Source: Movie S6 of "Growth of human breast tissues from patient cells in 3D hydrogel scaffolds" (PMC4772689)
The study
The authors seed small clusters of primary human breast epithelial cells, from reduction mammoplasty tissue and depleted of fibroblasts, into transparent hydrogels made of collagen I, laminin, fibronectin and hyaluronan, with insulin, EGF and hydrocortisone. They study the shape, cell types and cell behaviour of the organoids, without added stromal cells.

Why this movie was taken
It is one of several time-lapse movies of organoids in the hydrogel, used to look at outgrowths over time. It is a single grey-scale bright-field view, with no fluorescent marker shown. The organoid had been grown for 8 days when filming began. Images were taken every 10 min on a heated stage with 5 % CO2; 145 frames cover about 24 h, played at 8 frames per second. No clock, scale bar or labels are visible in the first and last frames, and the paper does not state any added hormone treatment for this movie.

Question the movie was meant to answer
How do the outgrowths, and the cells within and at the ends of them, behave over time in the surrounding matrix?

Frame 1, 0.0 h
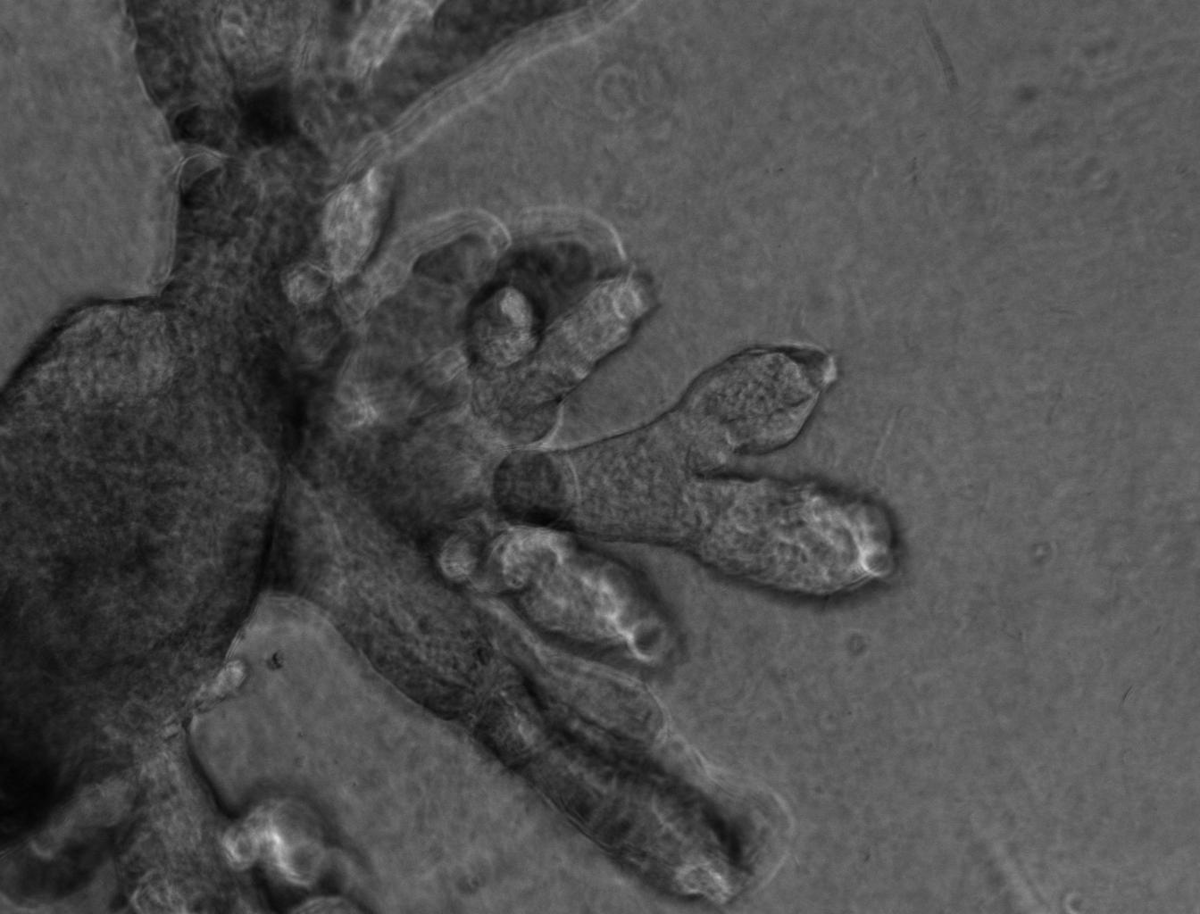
Human breast epithelial cells have rebuilt a branched, duct-like tissue here after 8 days in the gel, starting from a small cluster. In the breast, such ducts and lobules have luminal cells inside and contractile basal (myoepithelial) cells outside, against a basement membrane; growth requires cells to divide, rearrange and push into or remodel the matrix. With fibroblasts depleted and no stroma added, the epithelium must do this largely by itself, using collagen, laminin, fibronectin and hyaluronan as substrate and insulin, EGF and hydrocortisone as signals. Contrast comes only from tissue thickness and refraction, so cell types and lumens cannot be assigned.

The organoid is already well into branching. A thick, optically dense body, probably many cell layers deep, gives rise to broad trunks and several blunt, finger-like outgrowths. One outgrowth has split into two rounded buds, a sign that its tip bifurcated or sprouted sideways earlier. Cells remain packed in a granular, cobbled mass with mostly smooth borders, and the gel around them holds few obvious single cells, which suggests collective growth rather than scattering. One bud narrows to a small point, possibly a cell leading into the matrix. The movie will test whether tips advance, and how cells move within them.

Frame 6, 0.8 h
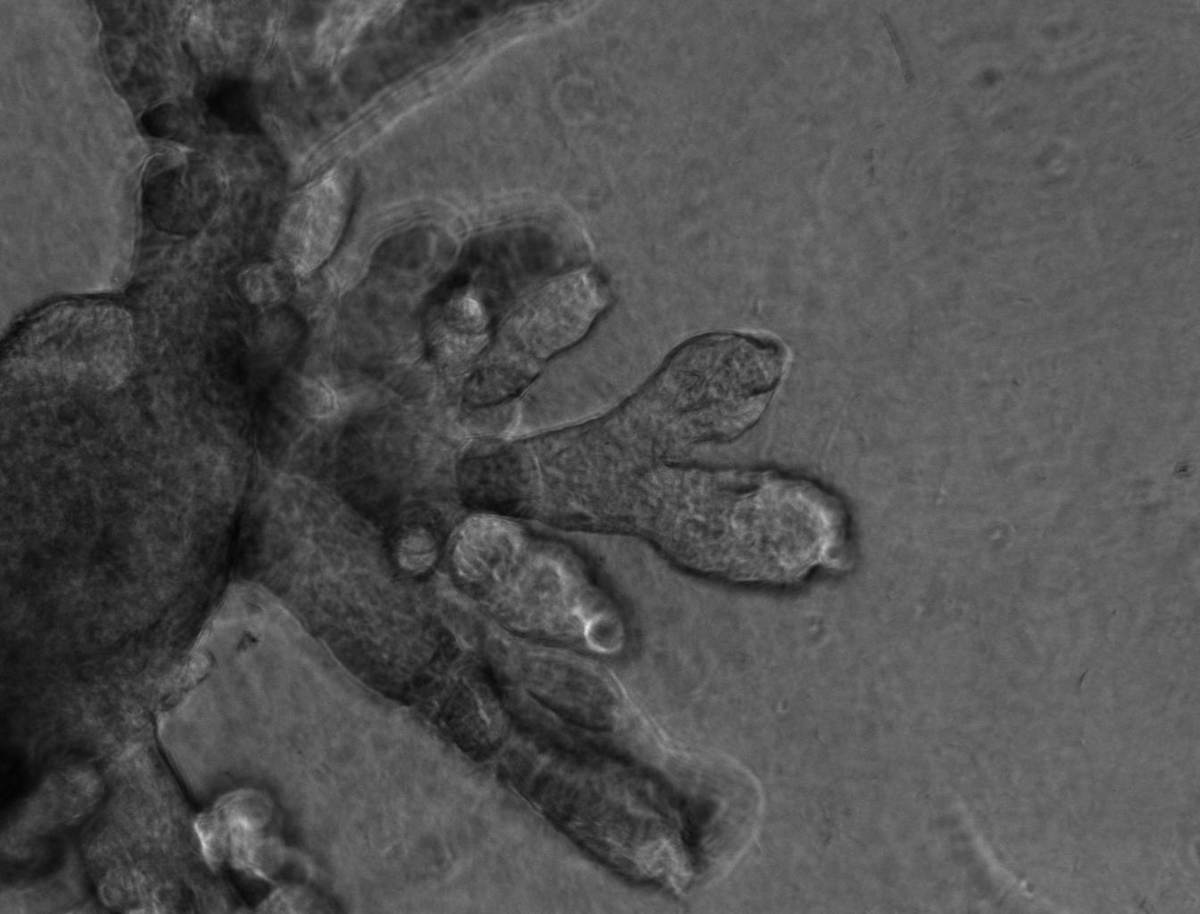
The cells at the bud ends change shape over these 50 minutes, while the branches themselves gain no clear length. The whole organoid shifts together with marks in the gel, so that displacement is stage or gel drift, not migration. In the forked outgrowth, the upper bud's pointed end becomes blunter and its internal texture changes, while the lower bud's bright end cells change shape and leave a small, uneven protrusion. The point may have been partly pulled in or may have left the focal plane, so whether it is a leading cell stays open.

A rounded cell becomes more distinct at the end of the middle finger, just below the fork. It could be entering mitosis, loosening from its neighbours or dying, but no division or detachment is visible, and a small focus change could add to its sharpness. The trunks hold their shape, so tip cells are probably exchanging contacts and remodelling their actomyosin cortex faster than the whole tissue can extend into the matrix.

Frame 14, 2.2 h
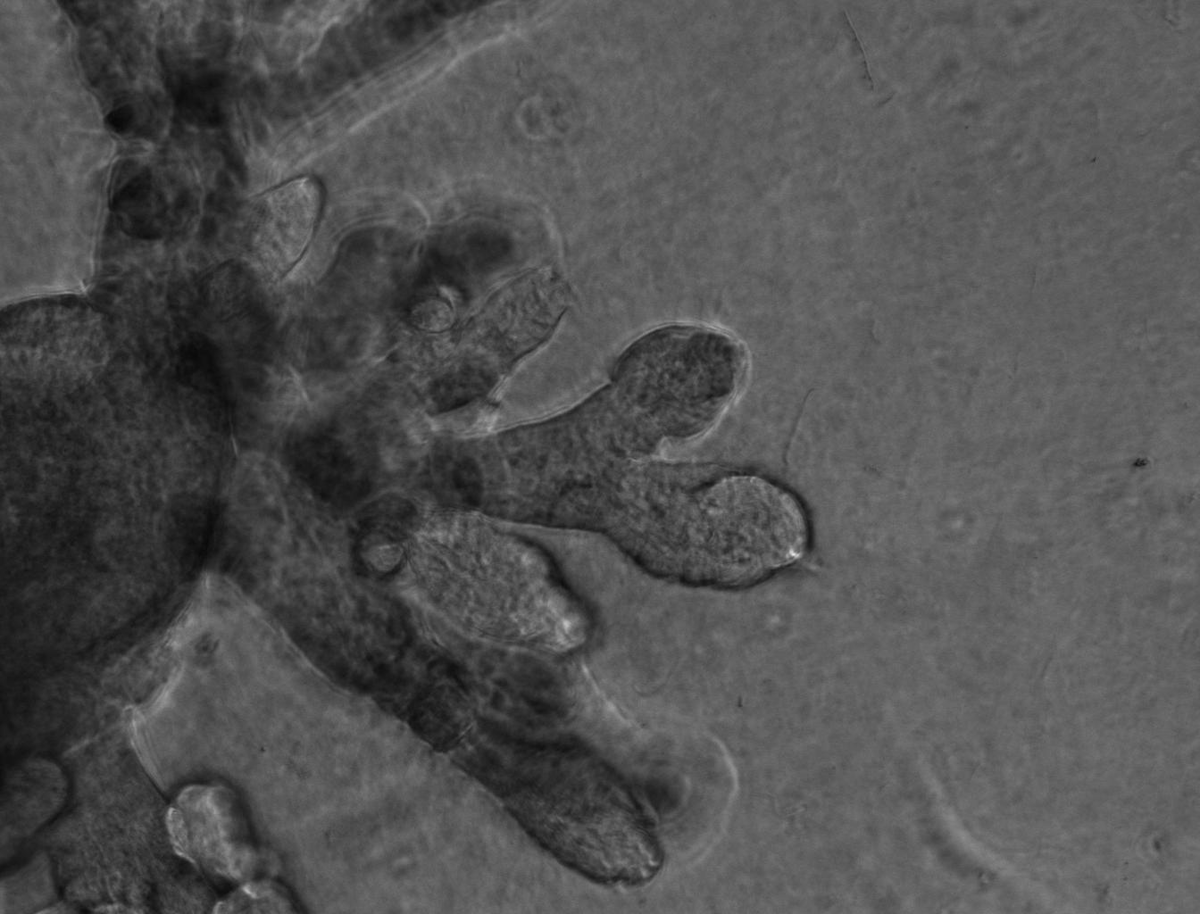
The buds hold their length while cells inside the upper bud stream past one another, so this is internal rearrangement without net outgrowth. In that bud, cells on the flank facing the cleft move toward the tip relative to those on the outer flank, by roughly 6 % of the bud's width per hour. The buds' outlines also look rounder: the upper bud loses its inner creases and becomes a smooth knob, and the frayed end of the lowest finger rounds off. A bright halo grows around the upper bud as it leaves focus, so much of this smoothing is probably optical; cortical tension may add to it.

The rounded cell at the end of the middle finger loses its ring-like outline by about 1.5 h, leaving a small bright tip. It may have flattened back among its neighbours or moved out of focus; no daughter pair or detached remnant appears, so neither mitosis nor death is supported. The lower forked bud keeps a fine point at the same corner, which has not drawn the bud forward.

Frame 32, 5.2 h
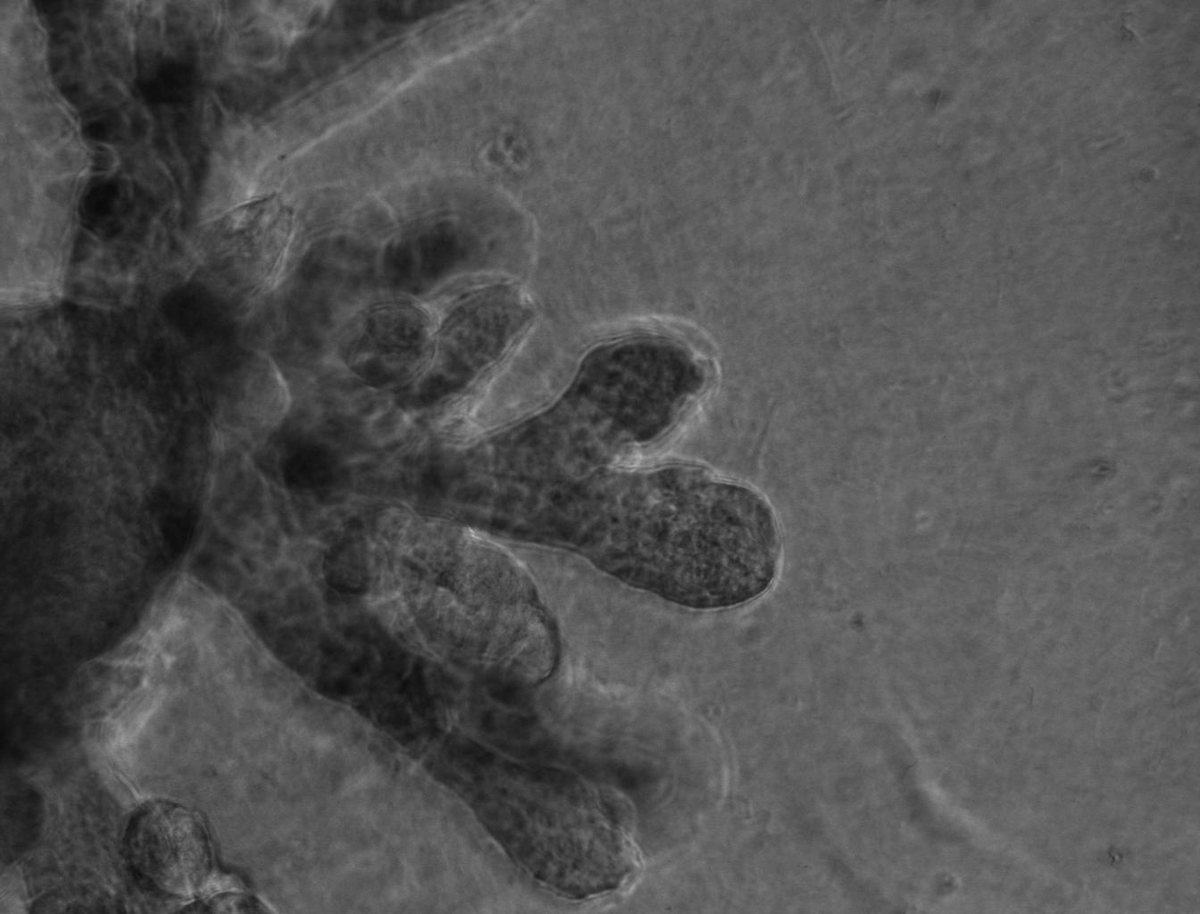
Cells keep circulating inside the upper bud while the forked outgrowth holds its length. Cells on its cleft-facing flank continue to move tipward relative to the outer flank, by about 6–9 % of the bud's width per hour, and a similar slip appears in the lower bud from about 3.5 h. Tips and cleft barely move against the gel. Gel marks and tissue draw together by about 3 % over these first five hours; epithelial pulling could do this, but so could settling of the gel or a change in magnification with focus. The lower bud's fine point fades by about 4 h, leaving a broad, smooth end; retraction is possible, although focus drift exaggerates the smoothing.

The middle finger's bright tip disappears, its end becomes a rounded lobe, and from about 4 h a shallow notch and internal crease appear beside it. Cells may be sliding past one another or folding the tip; a different optical section is equally possible. Nearer the body, a small ring beside another finger becomes a broad, cobbled lobe, more likely a bud seen end-on at another depth than growth.

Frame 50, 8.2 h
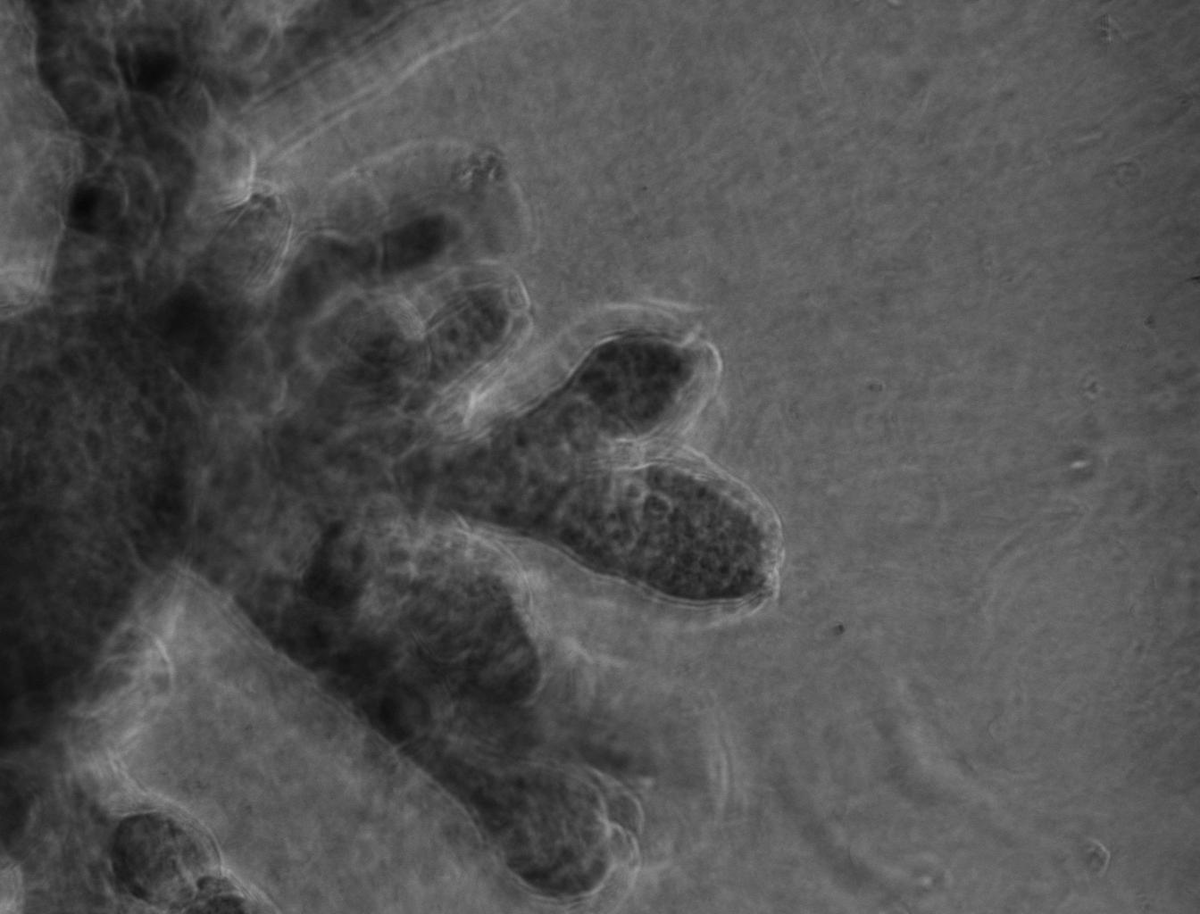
The forked outgrowth again shows small protrusions at its tips, and any forward growth is slight at most. The upper bud regains a point at its outer corner by about 5.7 h. The lower bud sharpens from about 6.2 h, ending with a small bright knob at its lower corner. Their return near the earlier sites suggests that cells there probe the matrix repeatedly, or that persistent protrusions left focus and came back. Against marks in the gel, the tips gain less than a tenth of a bud width, which the changing optical section could explain.

Near the cleft, a rounded cell becomes distinct inside the lower bud by about 7.7 h and remains. It may be preparing to divide, being displaced or dying, but no daughter pair appears. The lowest finger gains thin, bubble-like outlines around its tip, possibly cells bulging or blebbing, or a neighbouring lobe overlapping in depth. The broad lobe near the body loses detail mainly through defocus.

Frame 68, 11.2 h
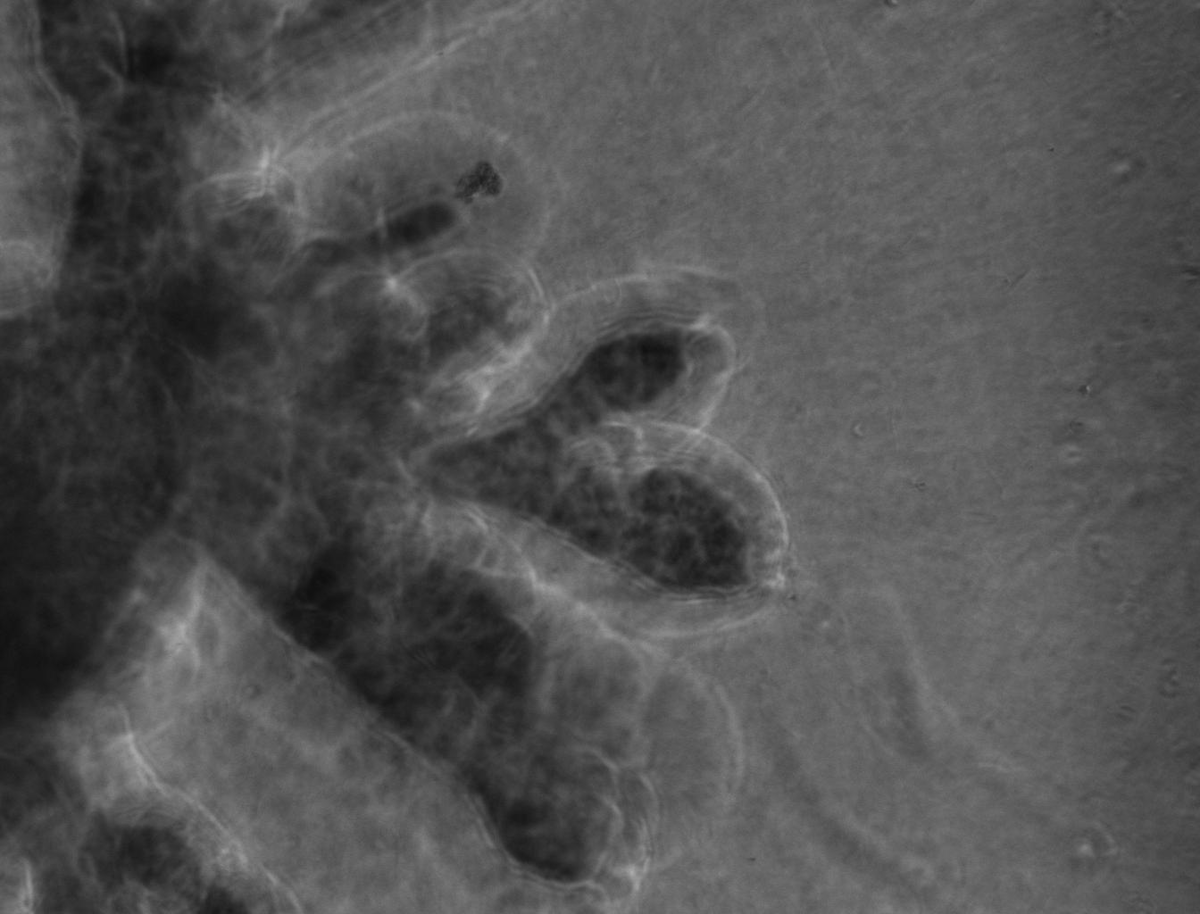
The forked outgrowth keeps its two-bud form, with fine activity at its surface; clear elongation is still lacking. Against nearby gel marks, its tips gain at most a small fraction of a bud width, and the changing focal plane makes even that uncertain. The lower bud keeps its bright corner knob, with fine irregular extensions beside it from about 9.2 h. Cells there probably probe or pull on the matrix at one favoured site. The rounded cell near the cleft becomes indistinct by about 9.7 h without a visible daughter pair, so its fate is unresolved.

Beside the lowest finger, a broad translucent lobe becomes easier to trace from about 9.2 h, mainly because another depth comes into focus, showing that the organoid branches out of the imaged plane too. The thin outlines at that finger's tip persist throughout, which favours rounded cells or an overlapping lobe over the short-lived blebbing I suggested earlier. A sharper dark clump in the upper lobe could be dead cells or debris.

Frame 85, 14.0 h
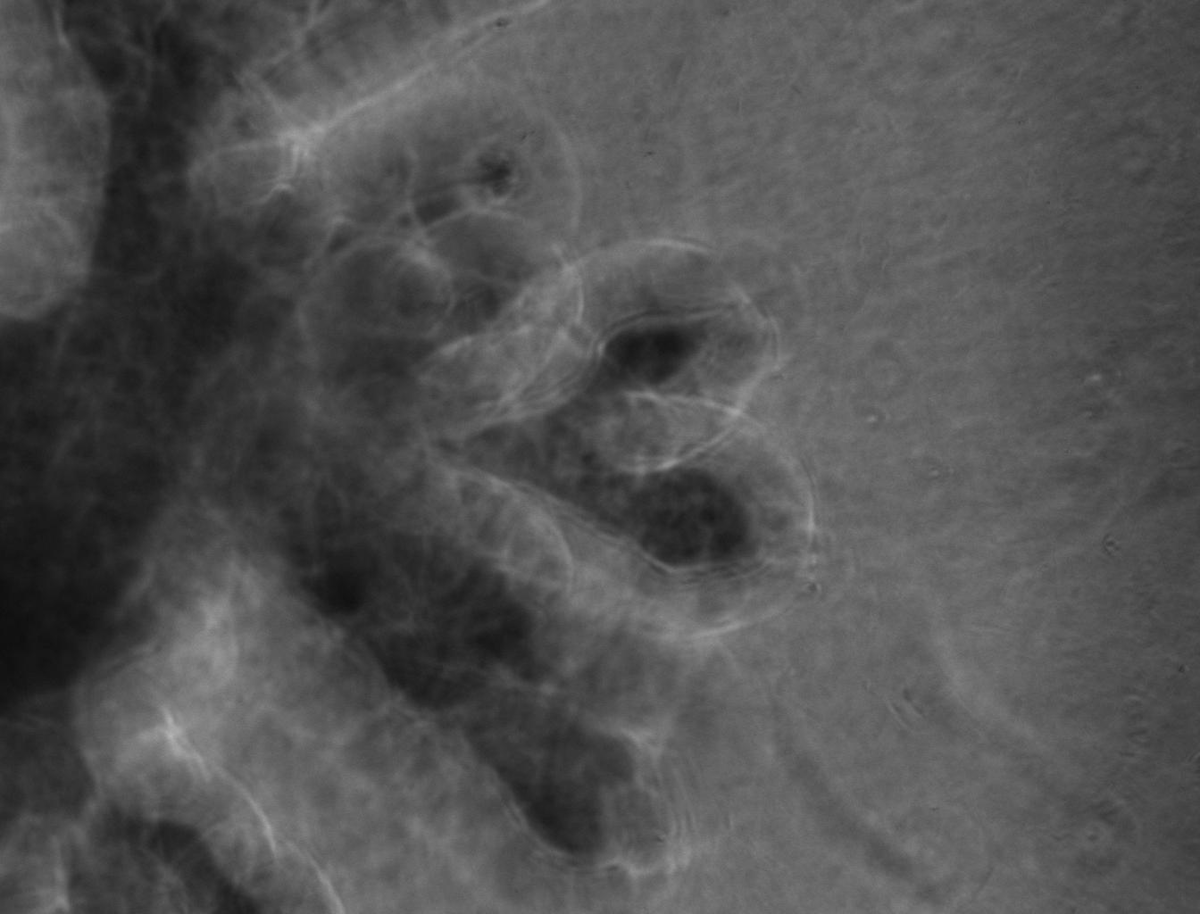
The organoid holds its branching pattern, and its outgrowths show no convincing lengthening. The forked outgrowth's tips and base shift together by a similar amount, so its small gain against gel marks is not evidence of tip-driven elongation. Focus moves steadily to another depth, exposing more of the three-dimensional shape: near the body, a small ring widens into a broad circle within about two hours, too fast for growth and supporting an end-on, dome-shaped bud. The lens-shaped outline between the forked buds is likewise better explained by lobes overlapping in depth than by a new cleft.

Cells at the tips may still be active. The upper bud carries short, irregular points around 12.2–13 h, and the lower bud's knob persists before becoming less distinct, as expected if cells repeatedly probe or pull on the matrix. In the lowest finger, a rounded outline stands out around 13 h and gives way to a frayed edge by 14 h, without a visible division. Cell rearrangement or defocus could explain this.

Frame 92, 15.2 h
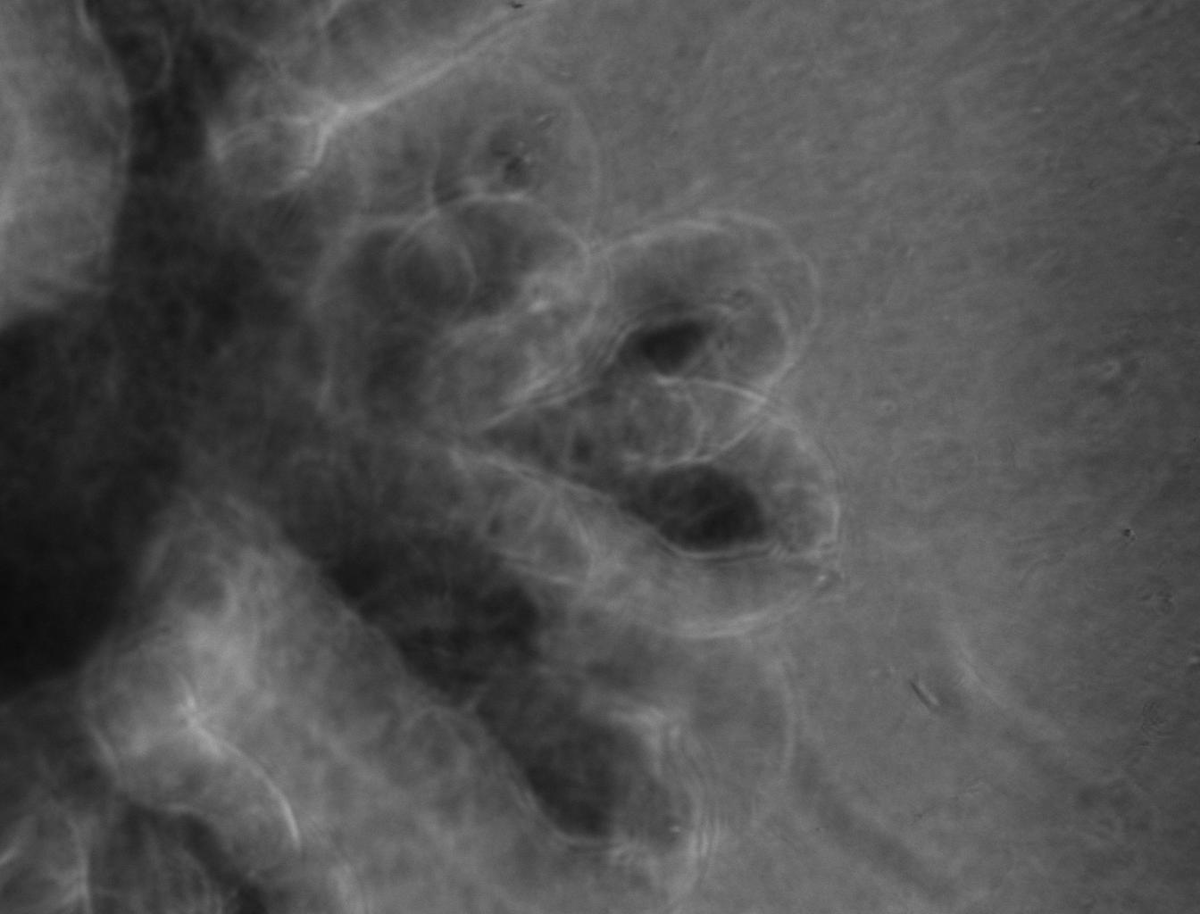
The outgrowths keep their length and branching pattern over this hour, so the organoid appears to be maintaining its architecture while any cell activity stays local. The forked tips shift about as far as the trunk and nearby gel marks, which again argues against tip-driven invasion. The lower bud keeps its small knob at the same outer corner, supporting a persistent attachment or protrusion there. It has not pulled the bud forward, and its earlier fading was probably defocus.

The upper bud seems to swell as a broad, smooth outer dome becomes clear and its irregular points lose prominence. A faint trace of that dome was already present at 14 h, so focus is probably revealing a wider part of the same bud. Those points may therefore have been cell edges at another depth, making my earlier matrix-probing reading less secure. The crisp rounded edge between the fork and the fingers below, already traceable at 14 h, merely strengthens, another sign of depth rather than growth. No cell division is resolved, and the image is too blurred to follow cells inside the buds.

